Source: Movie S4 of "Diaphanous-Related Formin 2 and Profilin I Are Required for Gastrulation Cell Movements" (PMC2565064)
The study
The authors inject zebrafish embryos at the one-cell stage with antisense morpholinos to knock down zdia2, a Diaphanous-related formin (a regulator of actin assembly), and test what it does in the cell movements of gastrulation. A standard control morpholino is used for comparison.

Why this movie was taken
To see cell boundaries more clearly than in the earlier DIC movies. Embryos were co-injected with morpholino and mRNA for membrane-associated GFP-GAP43 (green, marks cell membranes) and filmed by confocal microscopy with a 63x objective at about 50% epiboly to shield stage. The caption names the marginal deep cells of the blastoderm; the vegetal pole is toward the bottom. The caption does not give the treatment: from the file order this is probably the zdia2 splice-blocking morpholino embryo, with Movie S3 the control, but this is not certain. Single panel, GFP channel only. The printed clock runs from 2 min 40 s to 9 min 40 s, about 7 s per frame (from the clock and 61 frames). Scale bar 50 µm.

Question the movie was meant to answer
How do the marginal deep cells move, and what do their membrane outlines do, during this period?

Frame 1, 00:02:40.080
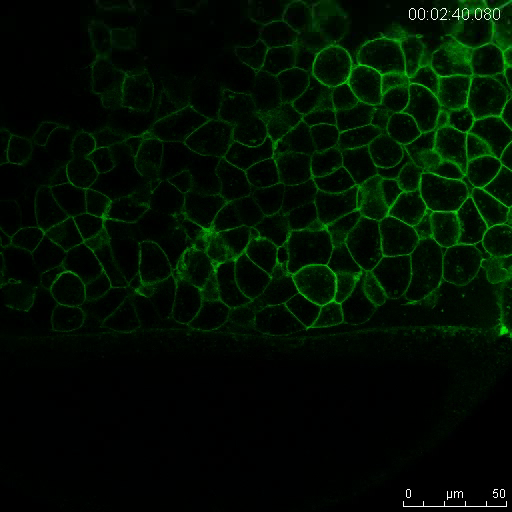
The deep cells at the blastoderm margin form a loose, multilayered sheet above the yolk, between the covering enveloping layer and the yolk syncytial layer. At this stage they normally spread vegetally by epiboly, while marginal cells turn inward at the germ ring and move animally as mesendoderm, and cells converge dorsally to build the shield. They do this by exchanging cadherin-based contacts and pushing out lamellipodia, filopodia and blebs, all of which depend on cortical actin. Formins such as zDia2 nucleate and elongate unbranched filaments, so knockdown could weaken protrusion, cortical tension or adhesion. The treatment here is probably the zdia2 morpholino, but this is unconfirmed.

GFP-GAP43 reports the plasma membrane, not actin itself. Most deep cells, roughly 15–20 µm across, now press into polygons with straight shared borders, so they are cohesive; a few are rounder, which may reflect weaker contact, higher cortical tension or approaching division. Hazy patches probably show membrane cut at a grazing angle. The cells stop at a smooth membrane bounding the yolk, probably the yolk syncytial layer surface, with a cell-free pocket above it on one side. Few outlines carry obvious protrusions in this optical section; whether the cells are moving needs later frames.

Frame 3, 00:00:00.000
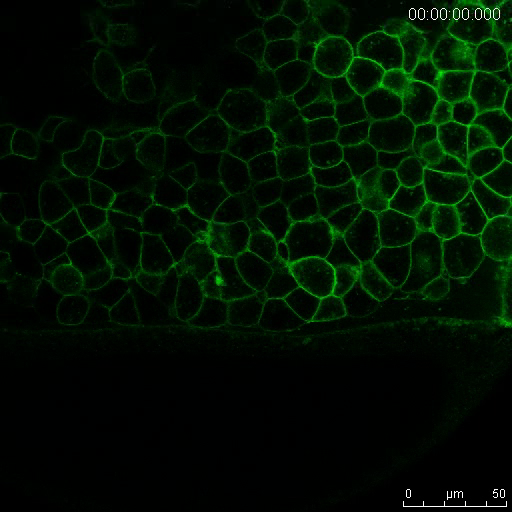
The clock steps back here, so this frame comes 160 s before the one in the first note, and I read the change from this frame to that one. Several deep cells probably complete division over that interval. In the upper part of the sheet, a broad oval cell is replaced by two smaller, rounded neighbours together filling about the same space. A bean-shaped cell on the sparser side also gives way to a rounded pair. Cleavage by an actomyosin ring would fit, though no furrow is seen closing, and cells entering the focal plane could mimic it. Some round cells in the first note are therefore probably new daughters.

Around them, most neighbours keep their shared borders, so adhesion persists. Near the margin, one patch develops knobbly membrane, possibly blebbing. A loosely attached cell on the animal side shows fine, filopodium-like extensions here that are gone later. Cells, and the junction where the blastoderm meets the yolk surface, both move vegetally by about 3–4 µm, while the outer outline of the yolk cell stays within about 1 µm. The whole embryo is therefore not sliding; the blastoderm is probably advancing over the yolk, as in epiboly, though a slow roll of the embryo is not excluded.

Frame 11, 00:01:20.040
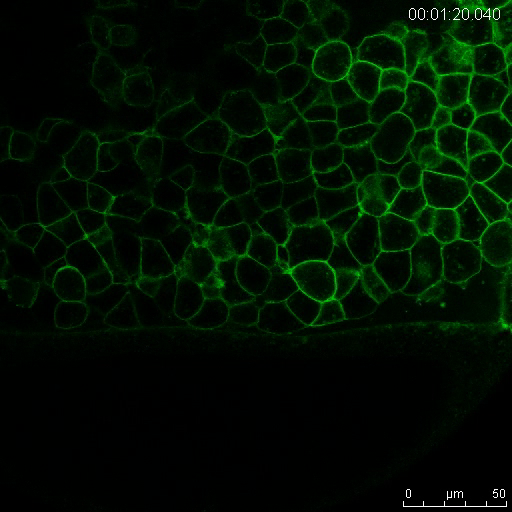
One of the larger deep cells in the denser part of the sheet is probably preparing to divide. It starts wider along the margin, then over about 40 s rounds, swings its long axis toward the animal–vegetal direction and becomes a tall, smooth oval, pressing the cell above into an oblique shape. Spindle-driven anaphase elongation would fit and is consistent with the earlier-inferred division, but no furrow or chromosomes are visible; relaxation of neighbouring contacts could also reshape it.

The bean-shaped cell loses its indentation and rounds up without splitting, probably through rising cortical tension, so any division there comes later. Near the margin, a pair of round cells flattens along a clearer shared border, although the upper one also comes into focus. Elsewhere, neighbours mostly keep their contacts. The cells move vegetally as a group by about 2 µm and the blastoderm–yolk junction by about 1 µm, with the yolk's outer outline still in place, so slow, shared epibolic spreading is a better fit than drift; no cell outruns its neighbours.

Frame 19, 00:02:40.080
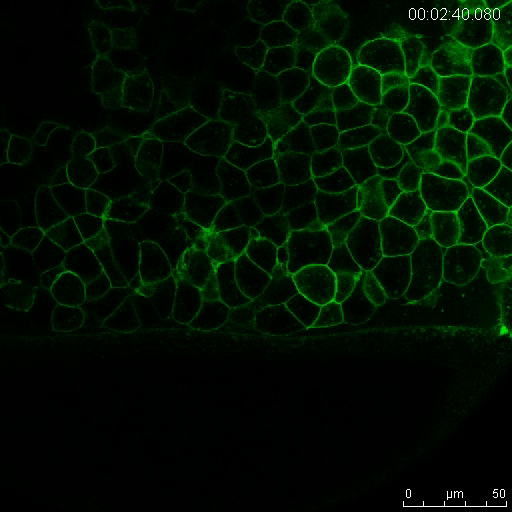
The tall oval deep cell completes furrowing, confirming that its earlier elongation was division. A waist forms within about 10 s, deepens on both sides, and by 40 s two round daughters sit roughly along the mother's long axis. An actomyosin ring probably drives this; final abscission is not resolved.

On the sparser side, the formerly bean-shaped cell pinches into a small and a larger rounded daughter. A third cell, farther toward the animal pole, becomes strongly waisted and is probably dividing too. In cultured human cells, the Diaphanous formin DIAPH3 builds the actin of the contractile ring (PMC8065111), so if this is a zdia2 morphant, residual zDia2 or other formins still support furrowing.

At the dense side, a round cell near the margin pushes out a small spherical bleb that grows into a lobed cluster within about 30 s. Local cortical weakening or detachment under pressure would fit, although a second division is possible. A cell facing the pocket also raises a bleb of about 4 µm that is gone within half a minute, and fine spikes, probably filopodia, project into the pocket where its bounding membrane meets the yolk. Neighbours mostly keep their contacts while the group moves a further 1–3 µm vegetally.

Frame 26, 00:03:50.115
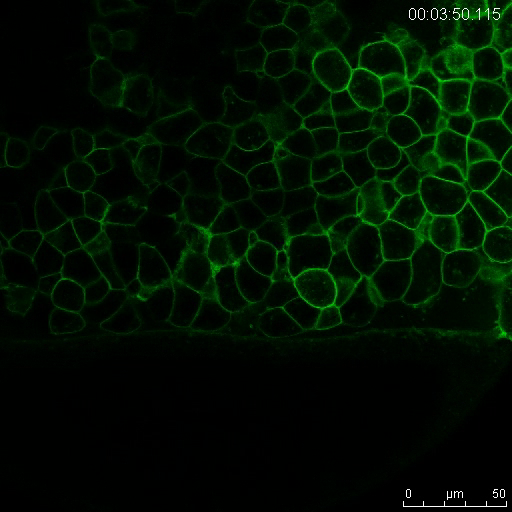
The waisted deep cell on the sparser, animal side now finishes furrowing, roughly a minute and a half after its waist appeared: the lower daughter closes into a round outline, while the upper one stays angular with a narrow projection pointing animally. Cytokinesis therefore goes through in several cells of this embryo, whichever morpholino it carries. A large, nearly circular cell in the dense upper part, steady for most of the interval, becomes an oblique oval in the last 20 s or so. This resembles the elongation before the earlier division, so it is probably entering anaphase, though no waist has formed.

From the dense-side lobed cluster a smooth bleb of about 7 µm stands out at 3:10, and the cluster then subsides to a blurred patch, which favours transient blebbing over a second division, unless it left the focal plane. The knobbly patch near the margin also smooths, consistent with cortical actin re-forming beneath blebs and retracting them. Next to it, a rounding cell carries a small bulb on its animal side, probably another bleb. Most neighbours keep their contacts as cells advance vegetally by 2–3 µm and the blastoderm–yolk junction by 1–2 µm along a still stationary yolk outline.

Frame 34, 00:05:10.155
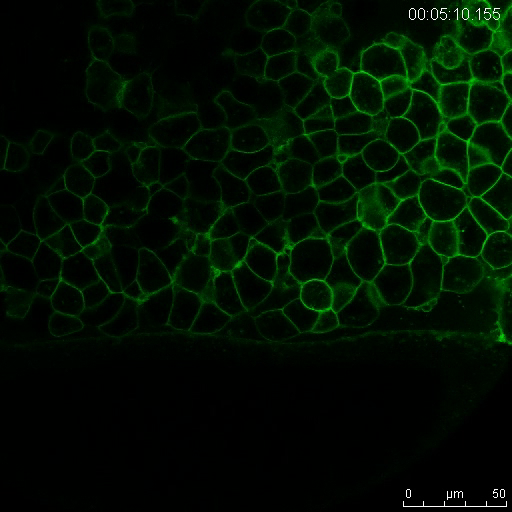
The large cell in the dense animal-side part divides, confirming that its oblique elongation was anaphase. It is mostly a smooth oval at 4:00, is notched on both sides by 4:10, deeply waisted by 4:30, and forms two rounded daughters along its long axis by 5:00–5:10. Constriction here takes roughly 40 s, as in the tall cell and faster than in the waisted one, although abscission is not resolved.

Near the margin, a squarish cell rounds into a near circle, probably by raising cortical tension, possibly before mitosis. The strongly labelled cell below it narrows from about 20 to 16 µm with no furrow; moving out of the focal plane is likelier than losing volume.

Cortical blebbing probably continues: a shallow bulge appears on a deep cell facing the cell-free pocket, and a lobed, rounded profile emerges near the animal-side edge. The earlier bulb beside the margin is gone, consistent with retraction. Most contacts persist, and cells and the blastoderm–yolk junction advance vegetally together by about 2 µm, so epiboly continues through the division.

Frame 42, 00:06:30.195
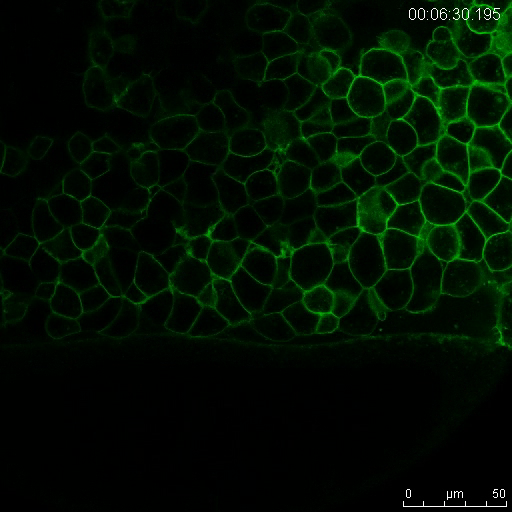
The deep cells spend this interval re-settling after division while their surfaces keep blebbing, and no new furrow forms. The two most recent daughters on the dense animal side lose their freshly divided outlines: the lower one flattens against its neighbours and gains corners, while the upper one turns hazy on one side and keeps only a crescent-shaped outline, probably because it slides partly out of the section. Falling mitotic cortical tension and rebuilding of cadherin contacts would explain the corners. An older, upright oval cell touching the lower daughter meanwhile becomes rounder, which may be early mitotic rounding. The strongly labelled round cell near the margin likewise becomes angular, but the larger one that rounded earlier has still not divided, so its rounding need not mean mitosis.

A blunt projection about 5 µm wide appears by about 5:50 between marginal cells, points toward the yolk, and by 6:30 has shrunk to a small round knob, so it is probably a bleb. The shallow bulge facing the cell-free pocket flattens. A cell near the animal-side edge blebs twice: a bulb almost 9 µm across at 5:30 merges back by 6:20, and another stands on its animal side at 6:30. Most contacts persist as cells and the blastoderm–yolk junction advance vegetally by roughly 2 µm.

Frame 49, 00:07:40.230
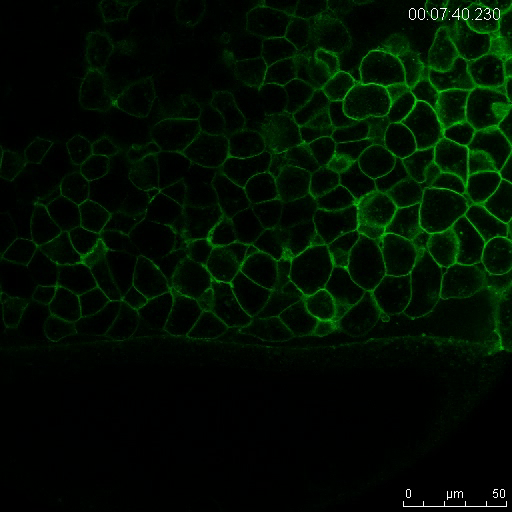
Another deep cell on the dense animal side enters the division sequence: the older oval cell beside the pair born at about 5:00, which had been rounding. It stays a compact rounded polygon until about 7:00, then by 7:20 lengthens along the margin to about 23 µm and flattens. By 7:40 its vegetal side is slightly indented, so anaphase elongation is probably giving way to the start of a furrow, though division is not yet shown. Its long axis runs across the animal–vegetal direction, unlike the first tall cell's, so division orientation is not uniform here.

Blebs mostly resolve. The knob between marginal cells stays about 4 µm across without growing, and the bulb on the animal-side cell merges into a smooth, pear-shaped outline, which fits cortical actin re-forming and contracting. Knobbly membrane between central cells also smooths, although focus may contribute. The marginal cell that rounded earlier becomes more angular without dividing, making mitosis less likely. Another marginal cell thins into a pointed edge along the yolk membrane, possibly a flat protrusion, though the section could also be cutting its base obliquely. Contacts largely persist, and the sheet advances vegetally by about another 2 µm.

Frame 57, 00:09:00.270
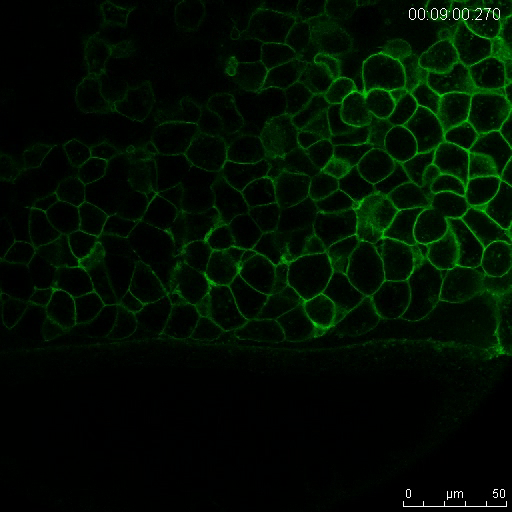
Two deep cells on the dense side complete furrowing almost together, which confirms that the flattened cell was in anaphase. Its vegetal indentation deepens first, an animal-side notch joins it by about 8:10, and two rounded daughters sit side by side along the margin by 8:50–9:00. Ingression takes about a minute, slower than in the tall and the round cell. Unequal contact with neighbours could explain why one side leads, but this is a guess.

Nearer the margin, a large polygonal cell elongates obliquely, is waisted by 8:10 and forms an obliquely arranged pair by 9:00. Contractile-ring function thus persists in several orientations, and neighbours reshape without separating.

The marginal projection's remaining knob disappears, consistent with bleb retraction, while the pear-shaped animal-side cell broadens into an oval. A small lobed profile sharpens at the sparse animal-side edge, possibly a new bleb or one entering focus. The marginal cell's pointed edge still lies along the yolk membrane. Cells and the blastoderm–yolk junction advance vegetally by about 2 µm, so epiboly keeps its pace while these cells divide.

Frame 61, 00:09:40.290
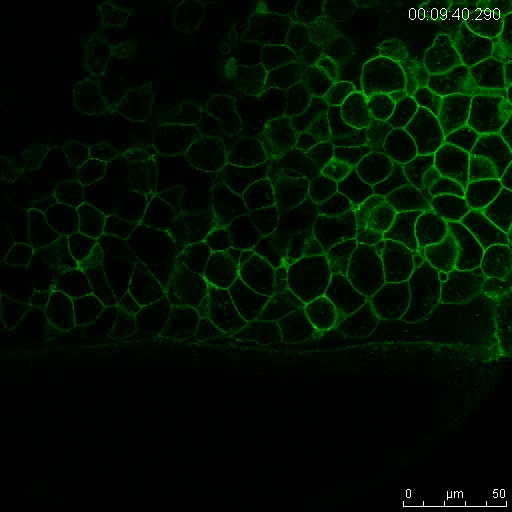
The new daughter pairs stay attached, most of them rounded, and no further furrow forms, while cortical blebbing resumes nearby. The dense-side cell near the animal edge that had smoothed into an oval pushes out a round bulb about 7 µm across by 9:10. Its neck then widens, and by 9:40 it has merged into a blunt dome that gives the cell a pear shape. Pressure forcing membrane off a weak cortex, then cytoplasm filling the bulge, would fit. This cell blebbed earlier too, so it goes through repeated bleb cycles. Small spherical profiles, about 4 µm across, appear between cells beside the pocket by 9:40 and may be new blebs.

Several hazy cells gain clear outlines together, so the section has probably shifted in depth. That could also explain why one daughter of the side-by-side pair looks smaller, and makes the small spheres less certain.

Over the whole movie, deep cells divide, bleb and reshape while largely keeping their neighbours, and move vegetally as a group at about 1.5 µm/min. The blastoderm–yolk junction advances about 15 µm along a nearly stationary yolk outline, which fits epiboly. This alone cannot identify the morpholino.

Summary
The marginal deep cells form a cohesive, multilayered sheet above the yolk, held together by contacts that are probably cadherin-based. A tension-bearing actin cortex probably sets how far each cell rounds, blebs or flattens against its neighbours. At least six cells divided in view. The tall oval cell and the bean-shaped cell were each in two by about 2:40, a waisted animal-side cell by 3:50, a round dense-side cell by 5:10, and a flattened and a polygonal cell by 9:00. Each lengthened or developed a waist, furrowed in roughly 40–90 s and left attached daughters, some of which soon became angular.

Rounded bulges of about 4–9 µm, probably blebs, came and went on several cells from about 2:00 onward. Meanwhile the sheet moved vegetally at about 1.5 µm/min. From 0:00 to 9:40 the junction where the blastoderm meets the yolk surface advanced about 15 µm, while the outer outline of the yolk cell stayed nearly in place. The embryo as a whole was therefore not sliding, and the movement is probably epiboly; a slow roll of the embryo is not excluded.

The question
The movie answers this partly. Cells move vegetally as a group, at similar speed near the margin and higher in the sheet, without outrunning their neighbours. The membrane facing the yolk moved less than the cells, about 4–10 µm, so many cells approached it, although a change in focal depth could contribute. Inward turning and dorsal convergence are not resolved.

Membrane behaviour is clear: cells keep most neighbours, divide (1:20 to 2:40, 5:10, 7:40 to 9:40), and bulge and smooth again (5:10, 6:30, 7:40, 9:40). Filopodium-like spikes are few. They last about two minutes on one loosely attached animal-side cell, and fine ones recur where the pocket's bounding membrane meets the yolk. Lamellipodia are not clearly resolved, though one marginal cell thins to a pointed edge along the yolk from about 7:00.

In the companion membrane movie, deep cells also move vegetally at about 1.5 µm/min, and rounded protrusions line their yolk-facing edge more densely than here. With one section per embryo and unconfirmed treatments, this cannot show whether zDia2 loss changed movement or protrusion.

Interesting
Cytokinesis succeeds repeatedly, along differing axes. If this is a zdia2 morphant, residual zDia2 or another formin may support the contractile ring. I am confident of the divisions, but not of that inference. Test: time furrowing with labelled myosin and histone in confirmed morphants, controls and mutants, and measure spindle angles.

One animal-side cell blebs at least three times (5:30, 6:30 and 9:10) without resolved advance. This could reflect a weak cortex, high pressure or ordinary gastrula blebbing. In other zebrafish gastrula cells, weaker membrane-to-cortex attachment increases blebbing and makes migration less direct (PMC2994655). I am moderately sure these are blebs and unsure of the cause. Test: image F-actin and membrane together in 3D, count blebs in both treatments, and try myosin inhibition and zdia2 mRNA rescue.

Cells gain on the yolk-facing membrane while some outlines at the margin shrink or leave the section. Cells may be crowding vegetally or slipping into other layers. My confidence is low because the focus shifts. Test: 3D nuclear tracking with a yolk syncytial layer marker.

